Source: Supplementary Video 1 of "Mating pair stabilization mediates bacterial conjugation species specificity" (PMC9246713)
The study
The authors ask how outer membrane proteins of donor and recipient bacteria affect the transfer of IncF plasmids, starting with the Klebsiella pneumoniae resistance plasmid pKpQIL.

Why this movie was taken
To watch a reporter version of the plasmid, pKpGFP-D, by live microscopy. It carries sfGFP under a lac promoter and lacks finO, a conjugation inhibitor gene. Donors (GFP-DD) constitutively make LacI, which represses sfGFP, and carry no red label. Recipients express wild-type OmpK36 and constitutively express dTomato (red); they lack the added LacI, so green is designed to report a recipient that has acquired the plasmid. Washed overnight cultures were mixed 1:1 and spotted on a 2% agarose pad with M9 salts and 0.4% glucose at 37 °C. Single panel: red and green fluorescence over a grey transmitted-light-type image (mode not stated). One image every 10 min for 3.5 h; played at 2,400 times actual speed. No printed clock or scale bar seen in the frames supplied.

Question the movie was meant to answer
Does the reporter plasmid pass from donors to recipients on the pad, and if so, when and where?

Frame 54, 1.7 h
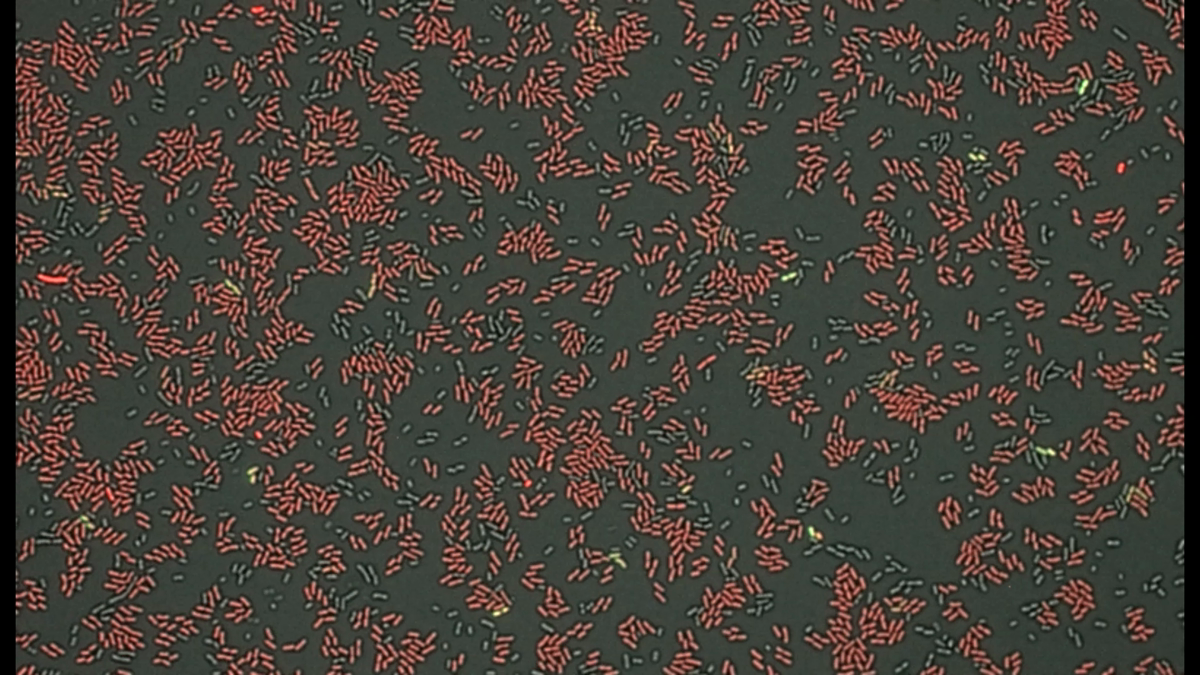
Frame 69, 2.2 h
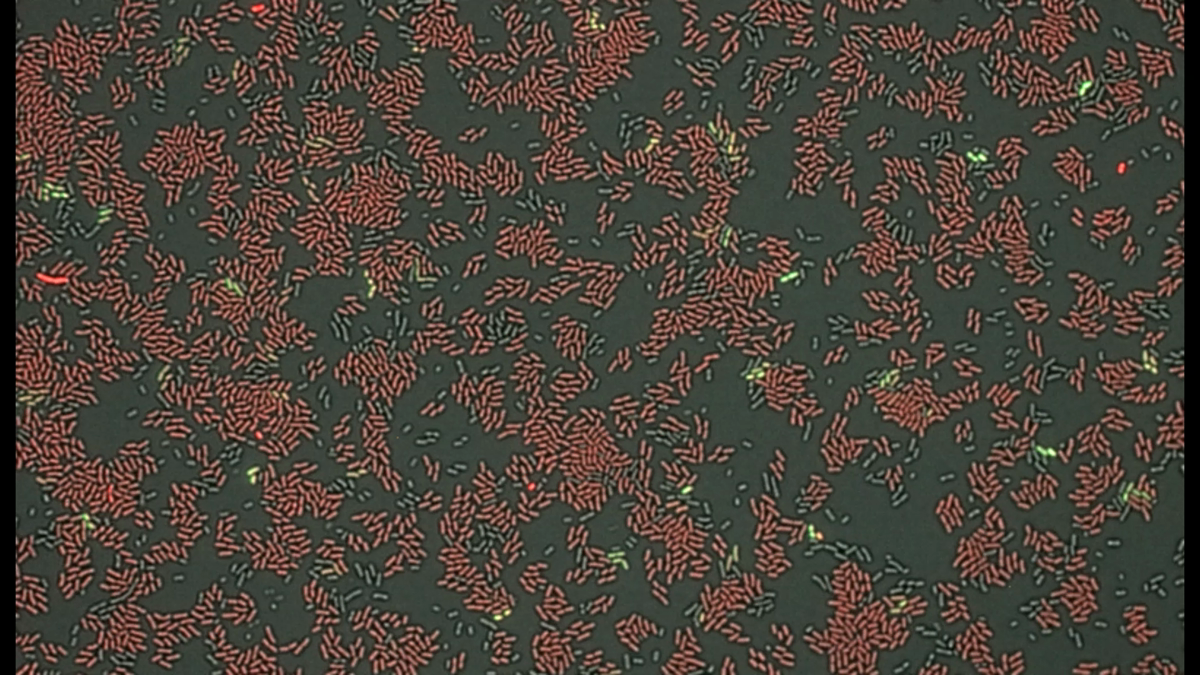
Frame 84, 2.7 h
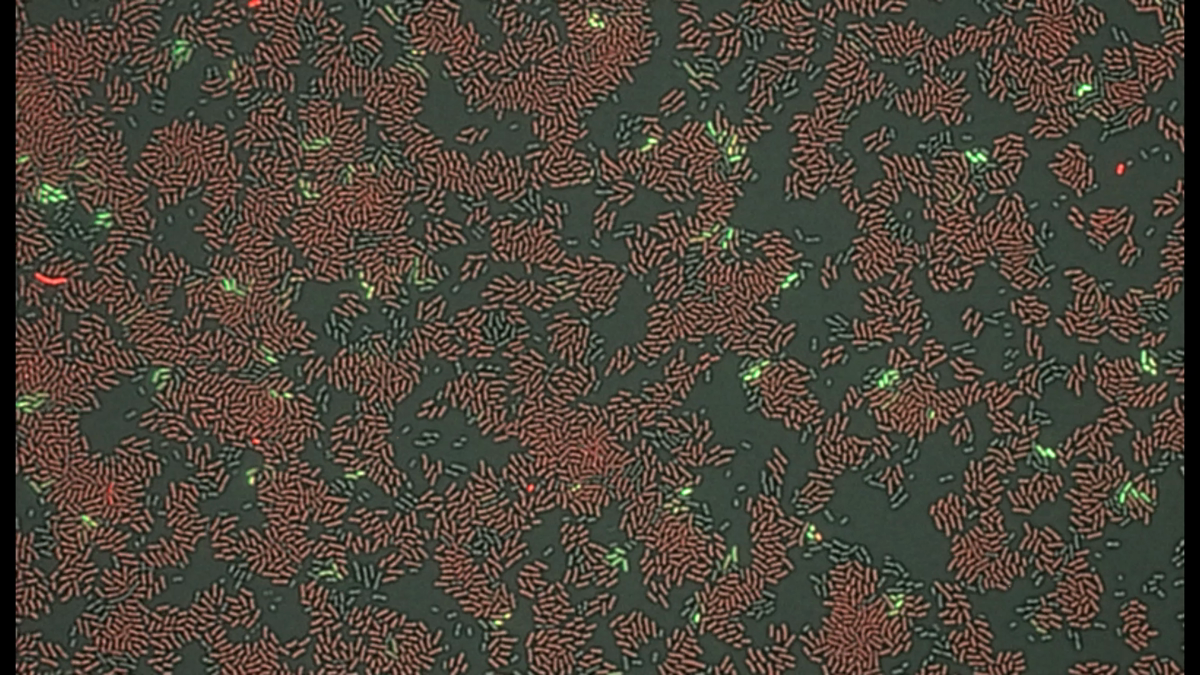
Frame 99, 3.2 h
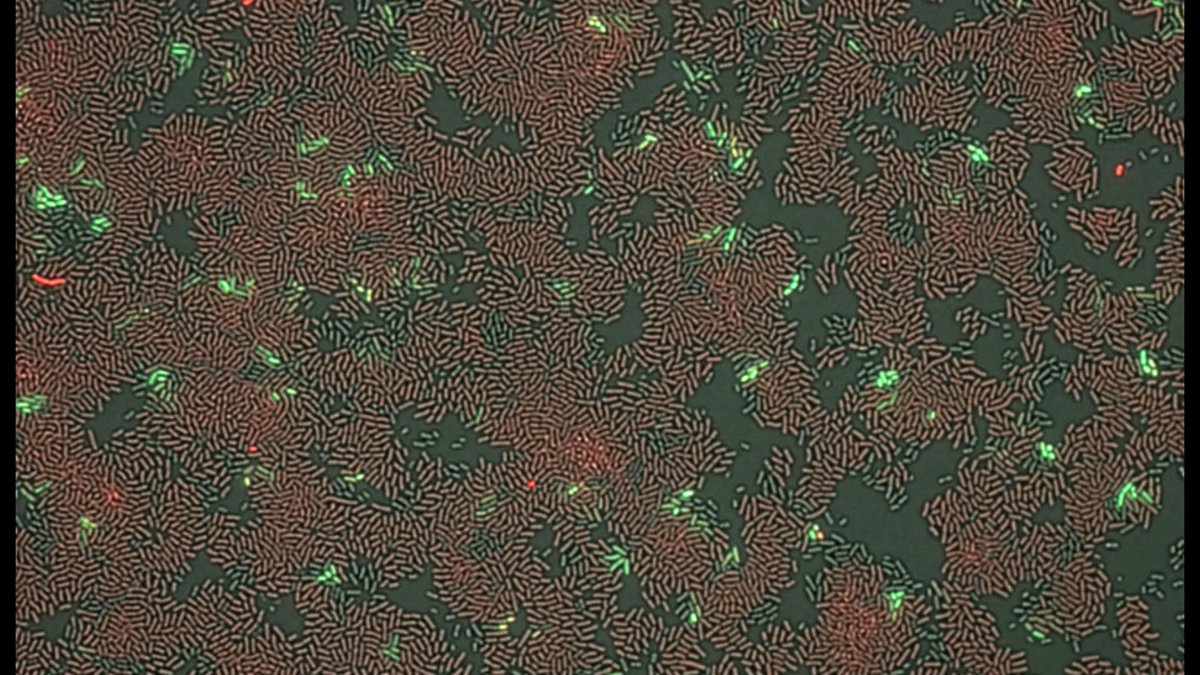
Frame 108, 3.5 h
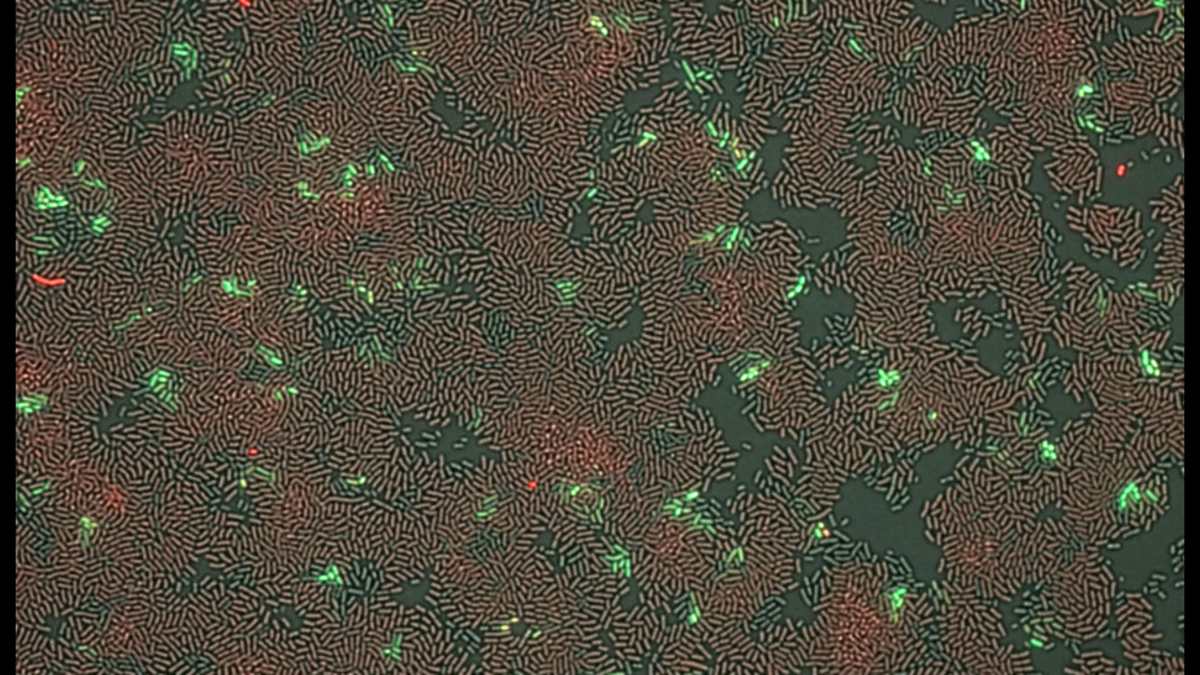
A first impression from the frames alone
Transfer hot spots: some donor groups seem to convert several separate recipients while many contacted recipients stay dark. Seen: separate positive groups appear on different sides of one growing donor pocket near the left edge from about 1.6 to 1.7 h, and several nearby positives arise along one upper-centre run. Many isolated donors touching recipients have no positive neighbour. Inference: transfer competence may be concentrated in a few donors or sibling donor groups that transfer repeatedly, perhaps an inherited transfer-on state. Larger donor groups also offer more contact, which could explain the clustering.

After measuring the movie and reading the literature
Plasmid transfer clusters weakly; cause unresolved
In one movie, newly green recipients share a donor neighbour somewhat more often than matched chance predicts (5 pairs against about 1.8), but the excess is small, depends on analysis choices, and cannot show whether a few donors are special or new recipients passed the plasmid on.

The cause cannot be tested here: there is no transfer-gene reporter in donors, no mark for onward transfer and no second movie.

The movie shows donors without a red label mixed with red recipients that turn green on receiving the plasmid. The first reader saw separate green groups around one growing donor pocket and along one vertical run, and proposed that a few donors or sibling families transfer repeatedly.

The green groups are there and trace to separate red founders. The growing pocket is not: 16 donor founders were present at the start and gave 23 cells by image 11, none more than 3. Across the field 674 of 920 donor founders had a single descendant by image 8, so an inherited state in donor families can hardly be tested. The file holds 16 images, about 150 min.

I traced 950 recipient and 920 donor founders. Contact matters, as it should: 38 of 576 contacted recipients were converted against 6 of 374 others by image 10. With about 0.06 detected events per contacting donor, most contacts staying dark is expected.

Do the same donors convert several recipients? A fixed-window shuffle gave 6 shared-donor pairs against 2.8 by image 11 (p=0.07). A better-timed test, counting only contacts up to two images before detection, gave 5 against 1.8 among 44 events (p=0.03 to 0.04), with other contact distances agreeing (p=0.044 and 0.011). By image 10 it was weaker, 3 against 1.2 (p about 0.1). Donor groups matched for size showed no excess (p=0.18). So there is a small excess, uncorrected for several tests and resting on the image where tracking is poorer.

The excess is short range: 7 pairs under 25 px against 2.2 (p=0.009), none under 50 px (p=0.36). Five of 44 events touched an earlier positive, against 1.3 expected (p=0.006). That fits onward transfer or a shared donor. Dropping such events from both data and null leaves 3 against 1.0 pairs (p=0.08), which settles neither.

Simulations disfavour competence in 5% of donors, make 10% unlikely by image 11, and cannot separate 20 to 50% from equal donors with confidence. A link to donor growth varies with threshold.

In the text, figures and supplements examined the paper reports only that transfer was seen. Local patches from a donor minority are described for R1. What remains is a weak, unreplicated hint in one movie.

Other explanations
1. Few competent donors (10% or fewer): about 8%. At gap 4 by image 11, a 10% competent fraction predicts 8.8 shared pairs and 5% predicts 14.9; 5 were seen (chance of so few 0.08 and below 0.005). By image 10 a 10% fraction is not excluded (0.17).
2. Moderate inequality (20 to 50% competent): about 25%. Predicts 2.8 to 5.0 pairs, which fits, but power is only 16 to 54%.
3. Growing donors transfer better (overlaps with 2): about 20%. In one setting 28 positives touched a growing donor vs 19.7 expected (p=0.003), in others no effect (p up to 0.94), across 24 correlated settings.
4. Inherited transfer-on state in sibling donors: under 5%, largely untestable. 674 of 920 donor founders had one descendant by image 8.
5. Onward transfer from new transconjugants: plausible for 5 of 44 events (1.3 expected). But they turned green only 1 to 3 images after the neighbour, and by the founder lists 3 of the 6 lineages flagged in a check also share a donor with it, so a shared donor fits too.
6. All equal, chance only: about 15%. Equal donors give 5 or more pairs in 3.5% of simulations by image 11 and 3 or more in 12.5% by image 10.
7. Artefact: under 5% for the green cells; founders were checked on a montage. Link quality falls after image 9 (low overlap in about 13 to 20% of links), and the significant results rest on image 11.

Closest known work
Nearest: PMC4010749 (opened by passage), a review of F-like plasmids. In R1 with intact FinOP about 1% of donors turn on tra genes, and transfer patches on agar come from some donors and not all. Same: the idea that a donor minority makes local patches. Differs: FinOP-repressed plasmid; here finO is deleted.
PMC7303359 (opened by passage): competent cells are usually a minor subpopulation. Differs: promoter regulation.
PMC9286271 (opened by passage): ICEclc, 2 to 5% competent cells. Differs: integrative element in Pseudomonas.
PMC11245611 (opened by passage): non-conjugating subpopulation, pKJK5 in P. putida. Differs: transcripts.
PMC9849209 (opened by passage): live F transfer; one donor often resends to the same transconjugant. Differs: not several recipients.
PMC7690428 (opened by passage): review; F transfer depends on growth phase.
PMC12658005 (opened by passage): F-plasmid microscopy assay; no donor clustering in the passages read.
Left as new: only a contact-matched count in a finO-deleted pKpQIL mating, weak and unreplicated.

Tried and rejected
My earlier conclusion of chance only is withdrawn: the better-timed test went against it. The first segmentation returned no output and was redone. The fixed-window test at three gaps and four windows gave shared-donor p of 0.06 to 0.31 and under-25-px p as low as 0.004. Local recipient density matching changed little. Donor grouping at time 0 or over images 0 to 4 agreed; without size matching, pairs by image 11 reached p=0.04 to 0.05. The donor-growth link depends on threshold and window; the larger effect in a check was not matched for donor number. Events after image 11 were left out (crowding). 6 of 44 positives by image 10 and 5 of 51 by image 11 had no contact at gap 4. Area-based growth may misassign crowded cells. No simulation of onward transfer was run.

